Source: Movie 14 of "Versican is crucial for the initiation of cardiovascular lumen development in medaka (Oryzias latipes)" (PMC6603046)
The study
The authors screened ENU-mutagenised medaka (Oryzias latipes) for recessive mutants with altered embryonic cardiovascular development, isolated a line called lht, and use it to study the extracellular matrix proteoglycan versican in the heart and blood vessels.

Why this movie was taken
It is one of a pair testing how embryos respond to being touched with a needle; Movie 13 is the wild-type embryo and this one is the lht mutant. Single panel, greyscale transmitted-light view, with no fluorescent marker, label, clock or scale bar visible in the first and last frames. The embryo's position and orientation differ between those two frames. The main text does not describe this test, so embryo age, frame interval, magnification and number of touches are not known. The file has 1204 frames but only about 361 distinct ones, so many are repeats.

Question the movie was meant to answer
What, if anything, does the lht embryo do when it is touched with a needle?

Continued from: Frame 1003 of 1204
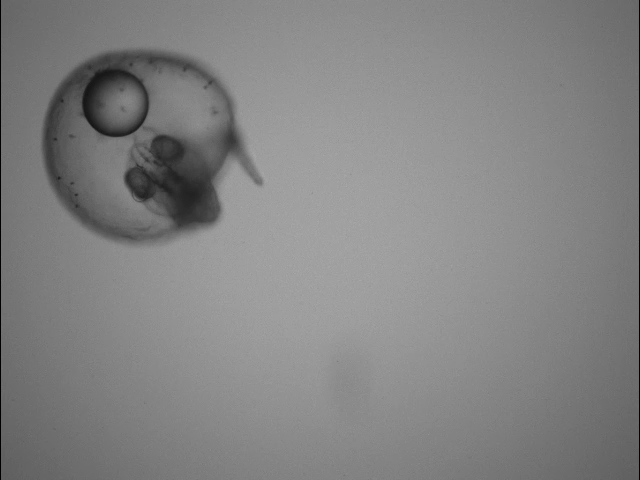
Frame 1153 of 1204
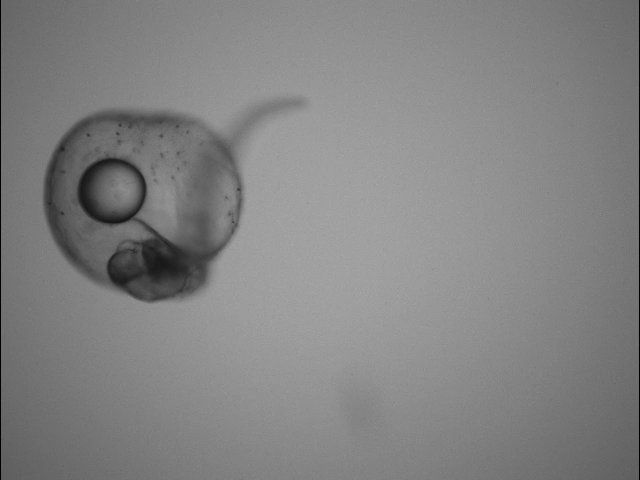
The mutant's tail unbends in one quick movement, and then its body rolls slowly upright, probably driven by the buoyant oil droplet. The tail swings from beside the head to an outward curve, its usual resting shape, while the body begins to turn. Trunk muscle relaxing with elastic recoil, or contraction on the opposite side, could each do this. The tail then holds that curve with no further bends, while the droplet moves gradually toward the middle of the yolk's upper face and the head swings down to its edge, ever more slowly. This return supports the earlier view that muscle had tipped the embryo against its buoyancy. Rolling along the dish, with some dish or water movement, probably explains the embryo's drift. No forceps are visible, so this is more likely the end of a spontaneous movement than a touch response.

The strand from head to droplet keeps beating through the turn. About every 16 frames it slackens into an arch, then pulls straight, and it does so about eight times here while the tail is still. The heart therefore contracts steadily despite being drawn out into a thin tube, and its rhythm does not visibly falter during the slow roll after the movement.

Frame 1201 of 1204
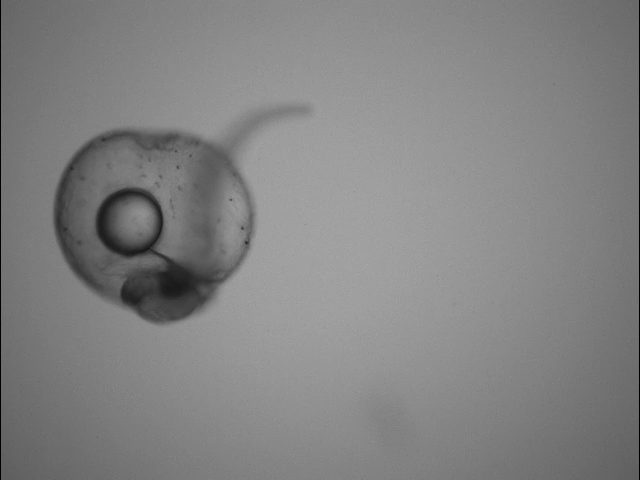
The mutant's heart continues to beat, seen as the strand between head and oil droplet slackening and tightening three more times. Each time the dark, straight strand bows out beneath the droplet into a broader, paler loop with two visible walls, then pulls straight again, at nearly the same interval of about 15 frames as before. Slackening as the droplet nears the head would not explain this, because the strand re-tightens after every loop while that approach continues. The tail and head hold their posture, so body movement is an unlikely cause. A stretched tube filling with fluid and then contracting fits best. The images are too few per beat, about five, to judge small irregularities or separate chamber contractions, and the movement does not show that blood is being pumped.

The tail neither coils nor beats, and no forceps are visible. The droplet and pigment cells keep creeping toward the head relative to the yolk outline, so buoyant righting was not quite finished. This roll brings a wrinkled dent more fully into profile at the yolk edge opposite the head, supporting a lasting pucker of the yolk surface rather than one needing ongoing pressure.

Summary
In fish embryos generally, touch to the skin excites trigeminal or Rohon-Beard neurons, which drive hindbrain and spinal circuits and then trunk muscle. Here the lht mutant, still attached to a large yolk, was pushed and rolled by closed forceps and sometimes bent actively. Early yolk and tail contacts (frames 1–274) produced only bends that passive deflection and recoil could explain. Presses near the head and oil droplet were followed by a tail fold to one side and then the other (274–349), a repeated trunk coil that outlasted the push (349–487), an inward coil followed by an outward fold (547–616) and probably another brief forward fold (616–691). Forceps passes over the tail (691–754) evoked no clear bend. A firm press turned the embryo over (754–829), and its buoyant droplet probably helped right it (829–847). With no forceps visible, the tail made a bout of repeated one-sided bends and the body tipped (853–1003), then unbent and slowly righted (1003–1153). The strand between head and droplet bowed and tightened rhythmically in the quiet periods (853–1003 before the bout, and 1003–1201), so it is almost certainly a beating, stretched heart tube.

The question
Yes, the lht embryo moves: it bends its trunk to both sides, usually just after presses near the head (274–349, 349–487, 547–616), so sensory-motor circuits and muscle are at least partly functional. Reversals, and a coil that held after the forceps left, are hard to explain by drag. Responses are inconsistent: tail passes (691–754) gave none, although the blurred prongs may not have pressed. The bout without forceps (853–1003) means that some bends around touch could have been spontaneous. No sustained swimming is visible. In the paired wild-type movie, embryos also coil around presses, sometimes bend without visible contact, and do not swim away, so no loss of movement is obvious by eye. Uncontrolled touches, few embryos and unknown timing prevent a measured comparison.

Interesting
First, the strand from head to droplet is visible from the first contacts and beats about every 16 frames (clearest 853–925 and 1030–1201). I am confident of the rhythm and fairly confident that it is the heart; the authors' other lht movies also show a drawn-out beating heart. Whether it moves blood is unknown. High-speed imaging with a cardiac muscle reporter and labelled blood cells would test chamber rhythm and flow.

Second, the embryo moves vigorously although no blood-filled vessels are evident on its yolk, where winding vessels are plain in the wild-type movie. Oxygen diffusing through the skin may support muscle at this size, which is a guess. Its radiating yolk folds (691–754) and later dent (1201) look like a slack or tethered surface; untouched mutants would separate this from pressing damage.

Third, the large bends followed presses near the head, not tail passes. Head-evoked responses may be better preserved, but confidence is low because force and contact varied. Calibrated touches to head and tail, with untouched controls and calcium imaging of sensory and motor neurons, would test this.

